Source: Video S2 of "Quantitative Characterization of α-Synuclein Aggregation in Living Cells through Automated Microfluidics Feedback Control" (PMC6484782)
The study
The authors use computer-controlled microfluidics to set the level of human α-synuclein, wild-type or the Parkinson's-associated A53T mutant, in living budding yeast (Saccharomyces cerevisiae) and film the cells.

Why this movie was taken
It is a control run on the A53T strain with three rising targets (4, 8 and 12 normalized units, 500 min each). A53T α-synuclein-GFP is made from a galactose-inducible promoter; galactose (GAL) induces it, glucose (GLC) shuts it off. Cells grow as a monolayer in a chamber at 30 °C, imaged every 5 min with a 40x objective; printed clock -10 to 1500 min. Top right: phase contrast. Bottom right: GFP, in grey. Top left: GFP level over time, with pale lines for the targets; the orange trace and band are presumably the population mean and SD. The red horizontal line is a fixed reference value drawn by the authors. Bottom left: medium delivered. No scale bar; GFP display scaling is not stated.

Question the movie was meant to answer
As the target level is stepped, how do the level and the distribution of α-synuclein-GFP in the cells behave?

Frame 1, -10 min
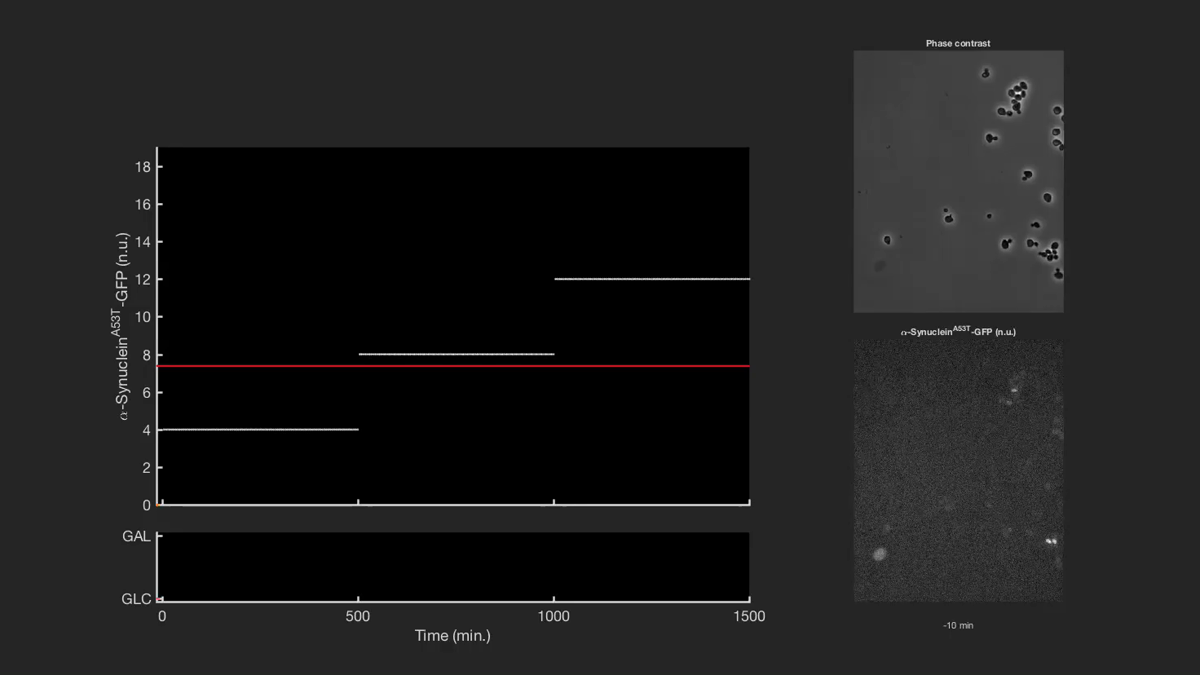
These budding yeast carry human A53T α-synuclein fused to GFP, under a promoter that works as a sugar-controlled switch. In yeast generally, galactose relieves Gal80's block on the activator Gal4, while glucose represses the GAL genes and overrides induction. Glucose stops new synthesis but does not remove existing protein, so the level must fall through growth dilution and degradation, with dilution probably dominating for a stable fusion. The controller can therefore push the level up actively but can lower it only as fast as the cells divide and degrade the protein. In other yeast work, α-synuclein binds membranes through its N-terminal helix, lining the plasma membrane at low dose and gathering into cytoplasmic foci, often with clustered vesicles, once dose is high. Stepping the target from below to above the reference line, at about 7.4, asks whether distribution changes with level.

For now the promoter is off: the medium reads glucose and the measured level sits near zero. The few founder cells, single, budded or in small clusters, leave most of the chamber empty, and most barely rise above GFP background. A few bright spots lie within clusters, and one diffuse blob coincides with a faint, ghost-like body in phase. These are probably autofluorescent or dying cells, though leftover fusion protein is possible; they are not evidence of induced aggregation.

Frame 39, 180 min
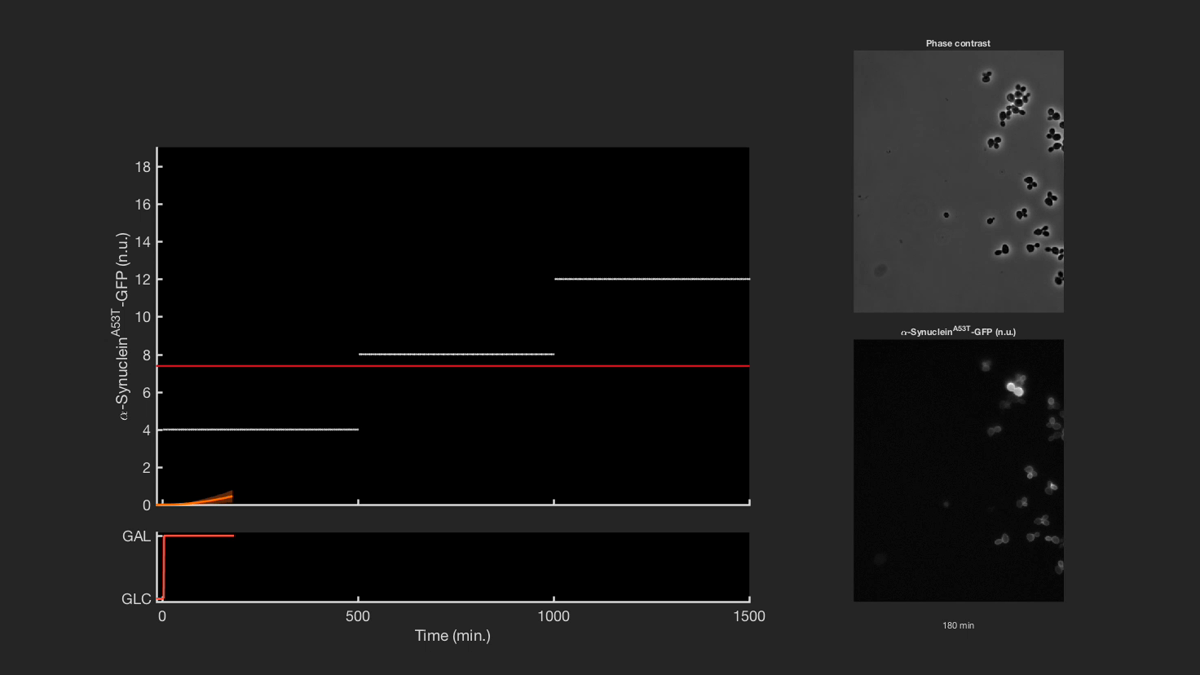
The cells have begun making A53T α-synuclein-GFP: the controller switched to galactose at about time zero and has held it there, well short of target 4. The mean stays almost flat for the first hour, then curves upward to about 0.5. Such a lag fits cells coming out of glucose, which must lift repression, build up galactose transporter and Gal proteins, then translate the fusion and mature its GFP.

Induction is uneven: most cells are dim, a few in the upper cluster far outshine the rest, and the SD band widens. Differences in when each cell's GAL switch or fusion gene turned on, or in gene dosage, could explain this. Several cells are brighter at the rim, consistent with plasma-membrane binding at low dose; lasting foci are not evident.

Buds have enlarged and small groups have gained cells, but growth is slow, so dilution is probably weak. The ghost-like body shows no induction, supporting a dead, autofluorescent cell; its apparent dimming probably reflects display rescaling.

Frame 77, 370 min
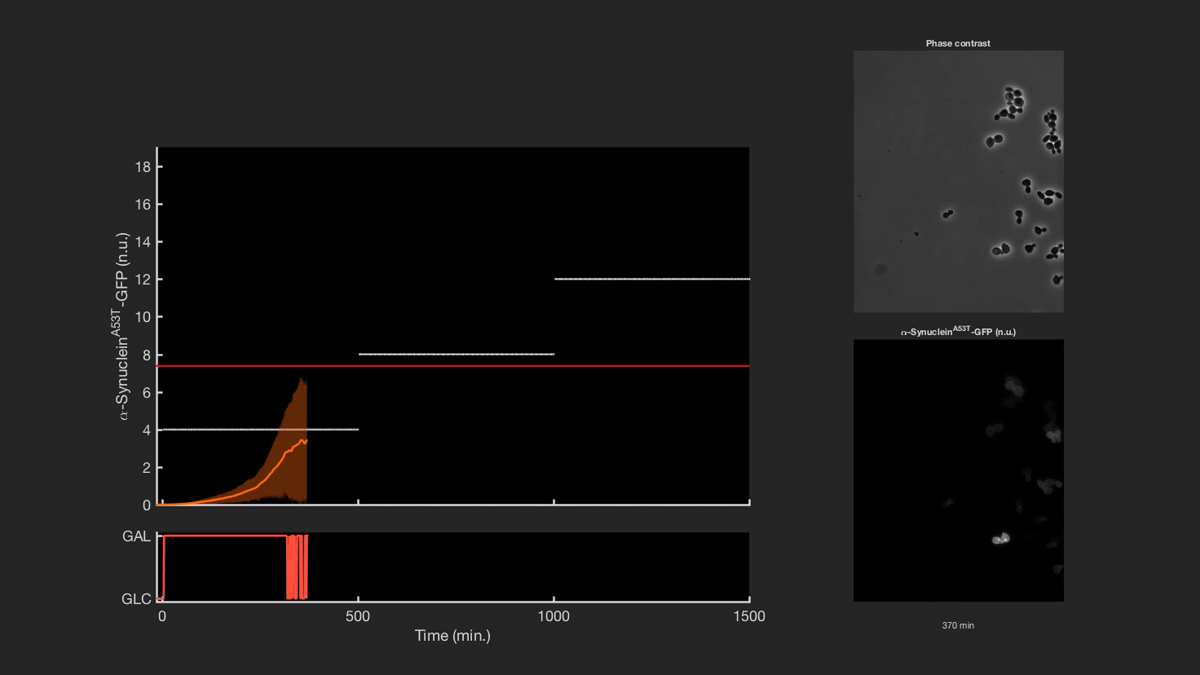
The cells now make A53T α-synuclein-GFP much faster: the mean climbs from about 0.5 to 3.4, steepening after roughly 250 min. Such acceleration fits the GAL system's positive feedback, in which more transporter and Gal3 strengthen induction; in other yeast work, cells coming from long glucose growth start this loop one by one, after very different waits (PMC5293160). From about 320 min the controller alternates glucose with galactose while the mean is still below 4, probably anticipating protein from existing mRNA and unmatured GFP. The rise slows and wavers, as expected if synthesis is interrupted while the accumulated protein persists.

The SD band now nearly matches the mean in half-width, so the average describes few individual cells. A pair in the lower group and a few right-edge cells overtake the early leaders in the upper cluster, favouring different induction timing or rates over a fixed early ranking. Most other cells look dimmer despite the rising mean, because the display follows the brightest cells.

One of that bright pair holds a bright patch, a possible focus but unresolved here. The lone cell has budded, but the uppermost group has gone and the pair beside the upper cluster has lost its buds, probably washed away. Cells still in view therefore understate division, and dilution cannot be judged from them.

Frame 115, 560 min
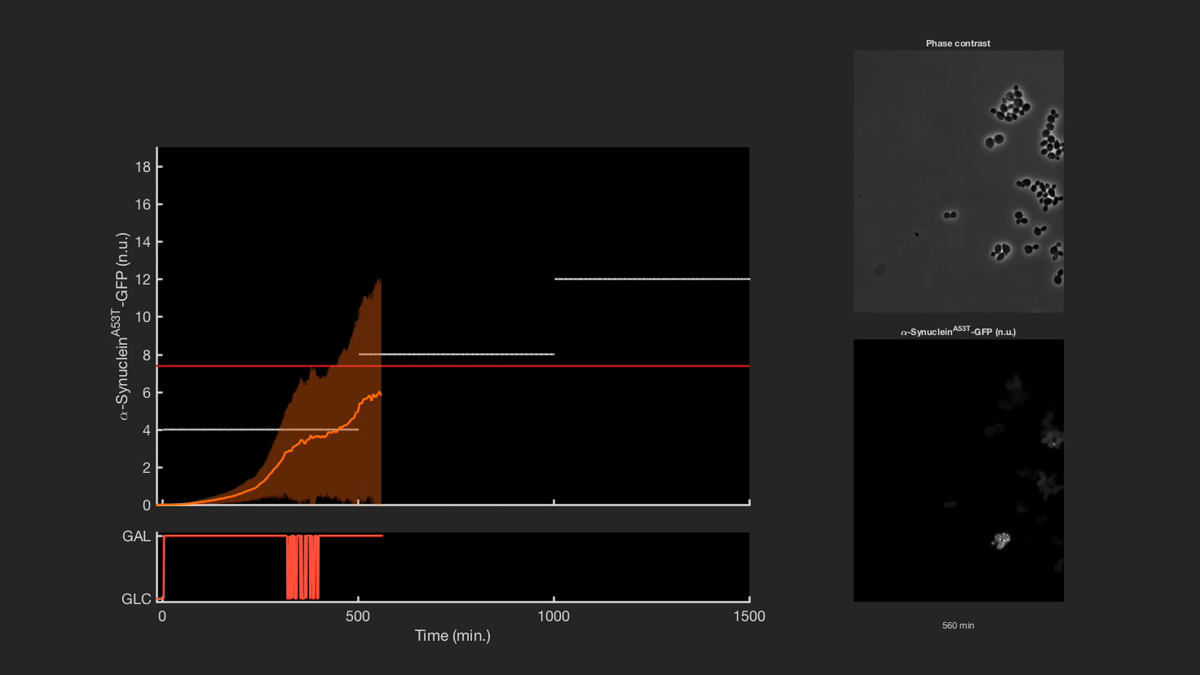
The cells have resumed fast synthesis of A53T α-synuclein-GFP after a pause. Under glucose pulses, until about 400 min, the mean hovers near 3.6. Galactose is then continuous, but the mean steepens only after about 450 min, passing 4 and reaching about 6. That delay fits renewed transcription, translation and GFP maturation. Galactose stays on above 4 before the 500 min step, so the controller probably anticipates the higher target.

Several clusters have gained cells, so dilution is no longer negligible and probably helped hold the plateau; synthesis now outpaces it.

The brightest pair has budded into a cluster of bright cells, suggesting that daughters inherit protein, an active GAL state, or both. The upper cluster also grows, but its early leaders no longer stand out. The SD now about equals the mean, and its upper edge reaches 12: a minority is well above the reference line while the mean remains below it. Compact bright spots resolve in the brightest cells and, from about 500 min, in a right-edge cell where one stays visible from frame to frame. This strengthens the case for foci in high-dose cells, though membrane folds or overlapping cells remain possible.

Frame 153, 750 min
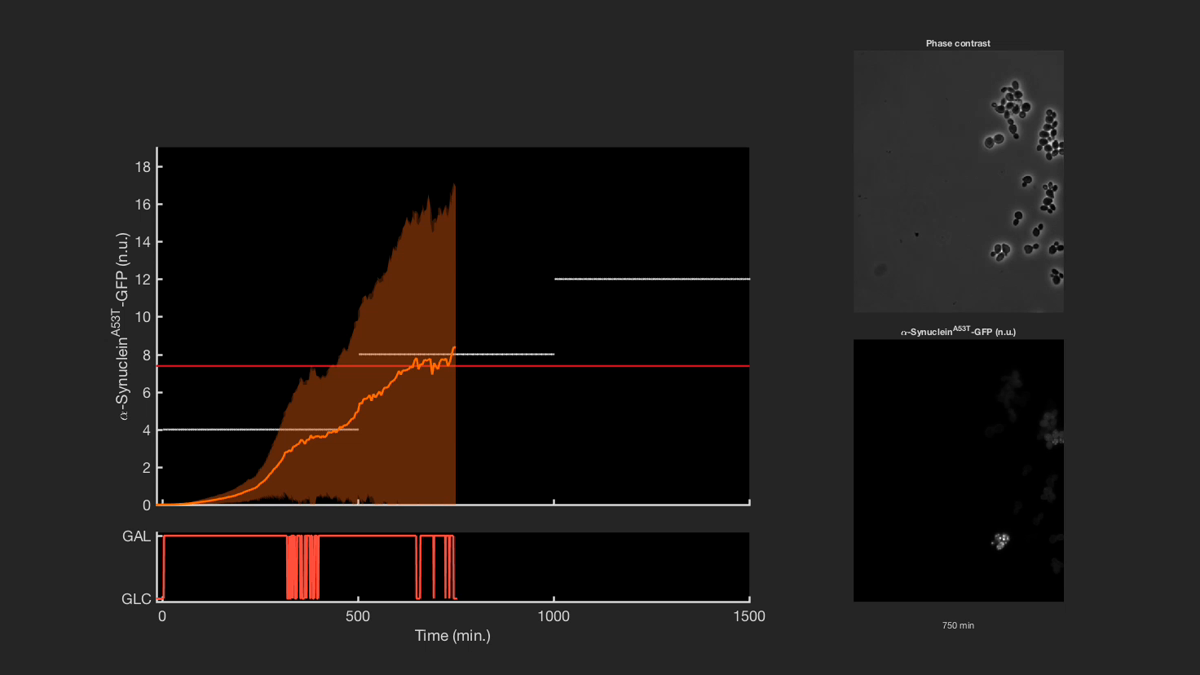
The cells keep making A53T α-synuclein-GFP under nearly continuous galactose, and the mean crosses the reference line at about 640 min. Glucose pulses begin near 650 min, below target 8, and the mean then hovers at 7.2 to 7.8 before jumping to about 8.4. These last dips and the jump take only minutes, too fast for dilution or degradation of a stable fusion. Cells do leave: the lone budded group drifts among the middle cells and is gone by about 615 min, and part of a dim middle cluster goes soon after. Those losses precede the 730-745 min jump, so segmentation noise explains it better.

The SD still about equals the mean, its upper edge now near 17, so the population remains split. The brightest lower group and several moderately bright cells at the right edge contain compact spots, supporting foci at high dose, while the dim clusters show none clearly.

That bright group has gained few if any cells, and one small bud has stayed small since about 560 min. High-dose α-synuclein may slow growth, or slow growth may concentrate the protein. Against a simple dose effect, the dim pair beside the upper cluster has not budded since shedding its buds near 205 min. The upper cluster sheds a small dim clump, which now trails from its lower side.

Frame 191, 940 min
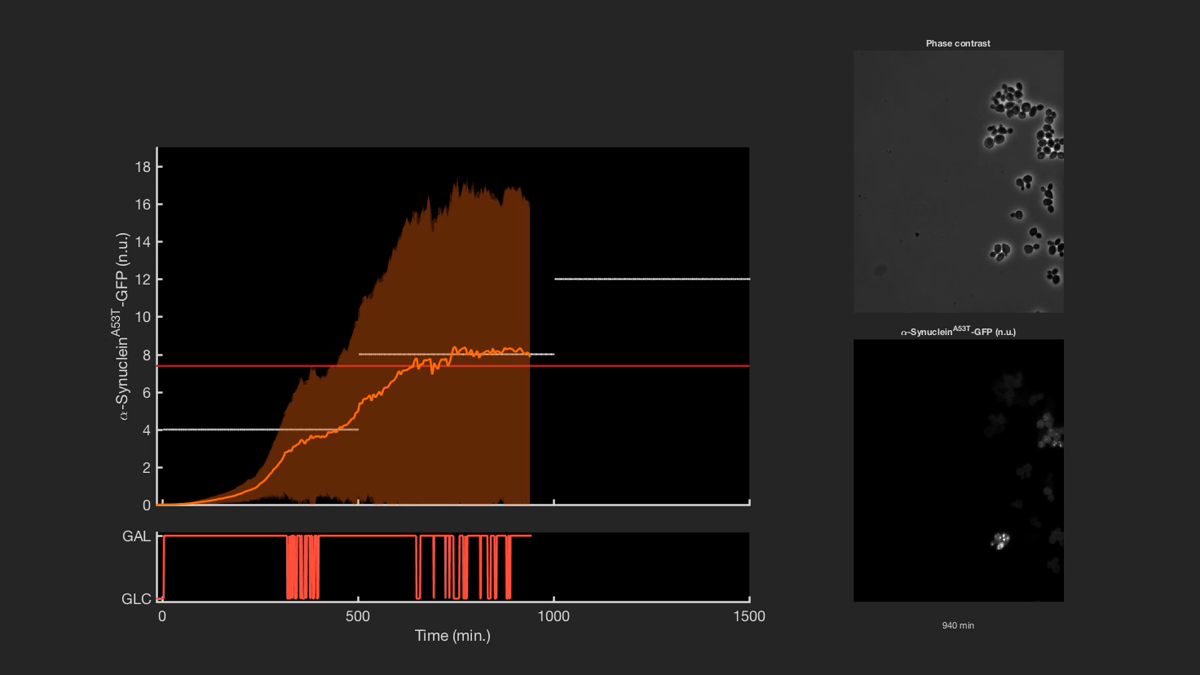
The cells now hold A53T α-synuclein-GFP near target 8: the mean stays at about 8 to 8.4 for nearly 200 min, so production and loss are roughly balanced. Glucose pulses are brief and galactose predominates, implying that appreciable synthesis is needed to offset growth dilution and any degradation. Galactose is continuous from about 890 min, probably in anticipation of target 12, but the mean has not risen, as expected from the induction lag seen earlier.

This is balance of the average, not of each cell. The SD band stays about as wide as the mean, its upper edge near 16 to 17. A small dim clump shed by the upper cluster comes to rest against the swollen dim pair at about 850 min and keeps budding there, so new dim cells may restrain the mean.

The dim pair itself adds no buds, and the almost GFP-dark cell beside the brightest group still carries the same bud. The brightest group has stalled too, but slow growth is clearly not confined to high-dose cells here, which weakens the dose explanation without excluding it.

Compact bright spots persist in the brightest group and have become more numerous in the right-edge cluster, consistent with foci but not proof of aggregates.

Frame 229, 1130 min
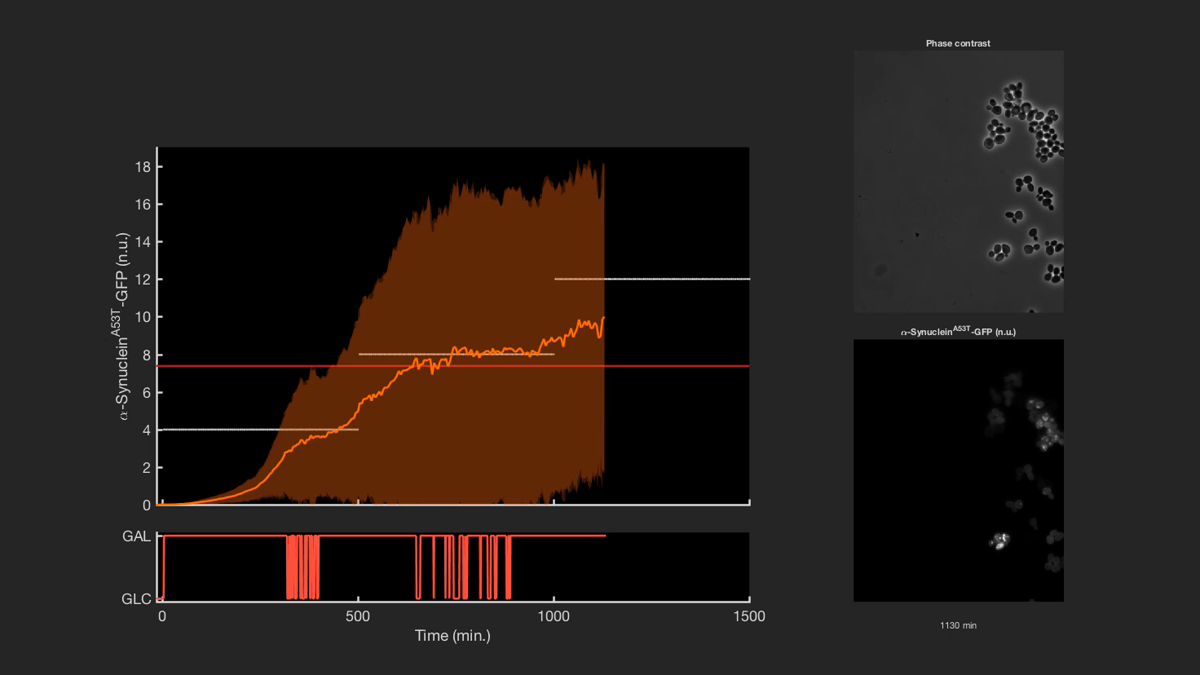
The cells are again accumulating A53T α-synuclein-GFP, but slowly. After about 70 min of uninterrupted galactose, the mean leaves the target 8 plateau near 960 min and reaches only about 9.5 to 10, well short of 12. This climb is a little over half as steep as the one from 4 to the reference line. With induction continuous, synthesis per cell is probably near its maximum and much of it is offset by growth dilution, since the upper and right-edge clusters have enlarged until they touch and the lone middle cell now carries two buds.

The SD band keeps roughly the same width while its lower edge lifts off zero to about 2, so spread relative to the mean has narrowed. The brightest group was about twice as bright as the right-edge cluster at 940 min and is now only about 1.6 times as bright, suggesting that other lineages are catching up while the leaders have levelled off. The right-edge cluster also gains cells, so rising expression there is compatible with division. In the brightest group the stalled bud has only just begun to enlarge.

Compact bright spots persist in the brightest group and are more numerous in the right-edge cluster. Two bridging cells between the clusters acquire them within about an hour, strengthening the link between foci and accumulation, though aggregation remains unproven.

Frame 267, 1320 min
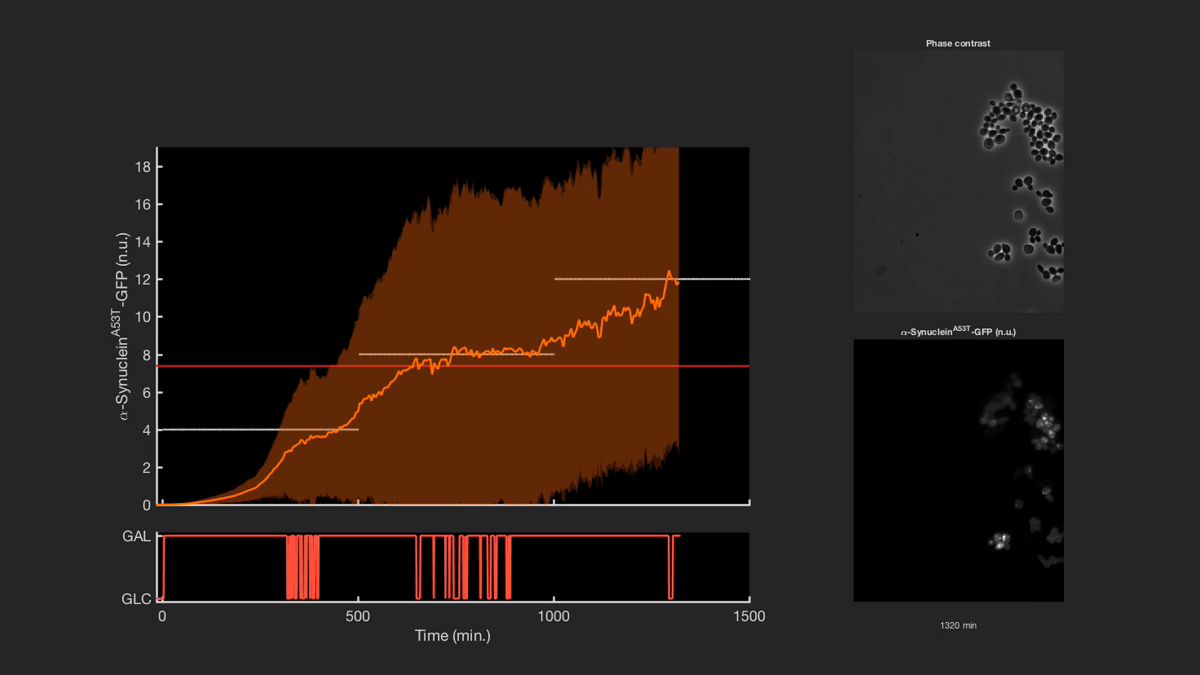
The cells bring mean A53T α-synuclein-GFP to target 12 only after about 400 min of uninterrupted galactose. The mean stalls near 10 to 10.5, reaches about 11, then jumps to just above 12 near 1290 min. A brief glucose pulse follows at about 1300 min. The jump and the slight fall after it take only minutes, so segmentation or a changing set of counted cells is likelier than synthesis or dilution; dim cells leave the middle cluster just beforehand. The slow climb beneath fits near-maximal synthesis largely offset by growth, as the upper clusters fill in.

The SD band's lower edge reaches about 3 while its top leaves the axis, so absolute spread persists but relative spread narrows slightly. The formerly dim left arm of the upper cluster now glows more and two of its cells show bright spots, supporting late induction.

The middle cell loses both buds at about 1175 min and stays single, pale and rounded, yet keeps moderate GFP and a compact spot. The almost GFP-dark cell beside the brightest group loses its long-stalled bud at about 1185 min and also pales, and several cells at the core of the upper cluster turn translucent. Cells of very different GFP level thus probably stop growing or die.

The brightest group resumes some growth: its stalled bud enlarges to near full size and is much dimmer than its mother. Compact spots persist in the older cells and stand out in the right-edge cluster, consistent with dose-linked foci.

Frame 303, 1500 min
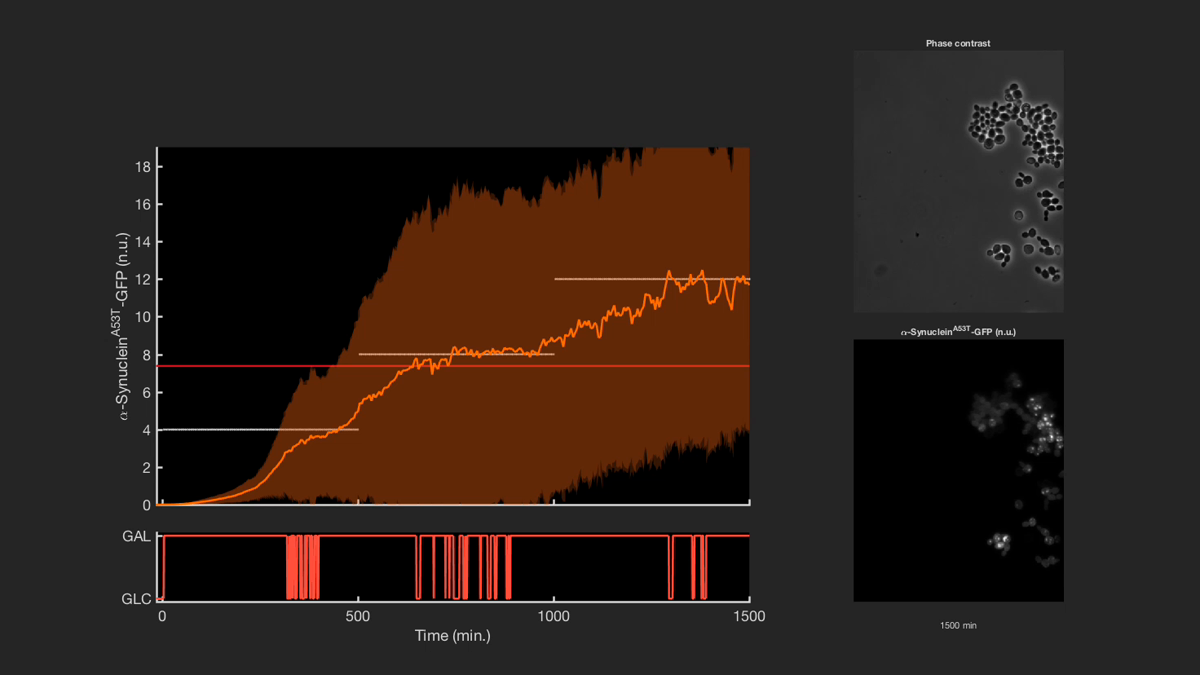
The cells now hold mean A53T α-synuclein-GFP near 12, with galactose almost continuous and only brief glucose pulses near 1355 and 1385 min. This suggests that synthesis just matches growth dilution plus any degradation. After about 1380 min the mean twice drops to about 10.5 and rebounds within tens of minutes. The rebounds outpace even the fastest earlier climb, so changes in the cells counted or segmentation are likelier causes than real protein turnover.

The upper cluster's left arm has gained many cells and still glows, so these dividing cells sustain expression. The SD band's lower edge reaches about 4, narrowing relative spread to roughly two-thirds of the mean. The right-edge cluster has nearly caught up with the brightest group, which is now only about 1.2 times as bright.

In the brightest group the once-stalled bud has itself budded by about 1440 min, and both young cells are dimmer than their spotted elders. Division has therefore resumed there, while the swollen pair at the tip of the left arm still has no buds.

Compact spots now mark more cells along the right edge, appear in a few cells of the small lower groups, and persist in the brightest group. Foci thus accompany rising dose, but dose and elapsed time rise together here, and the images do not establish aggregation or a sharp threshold at the reference line.

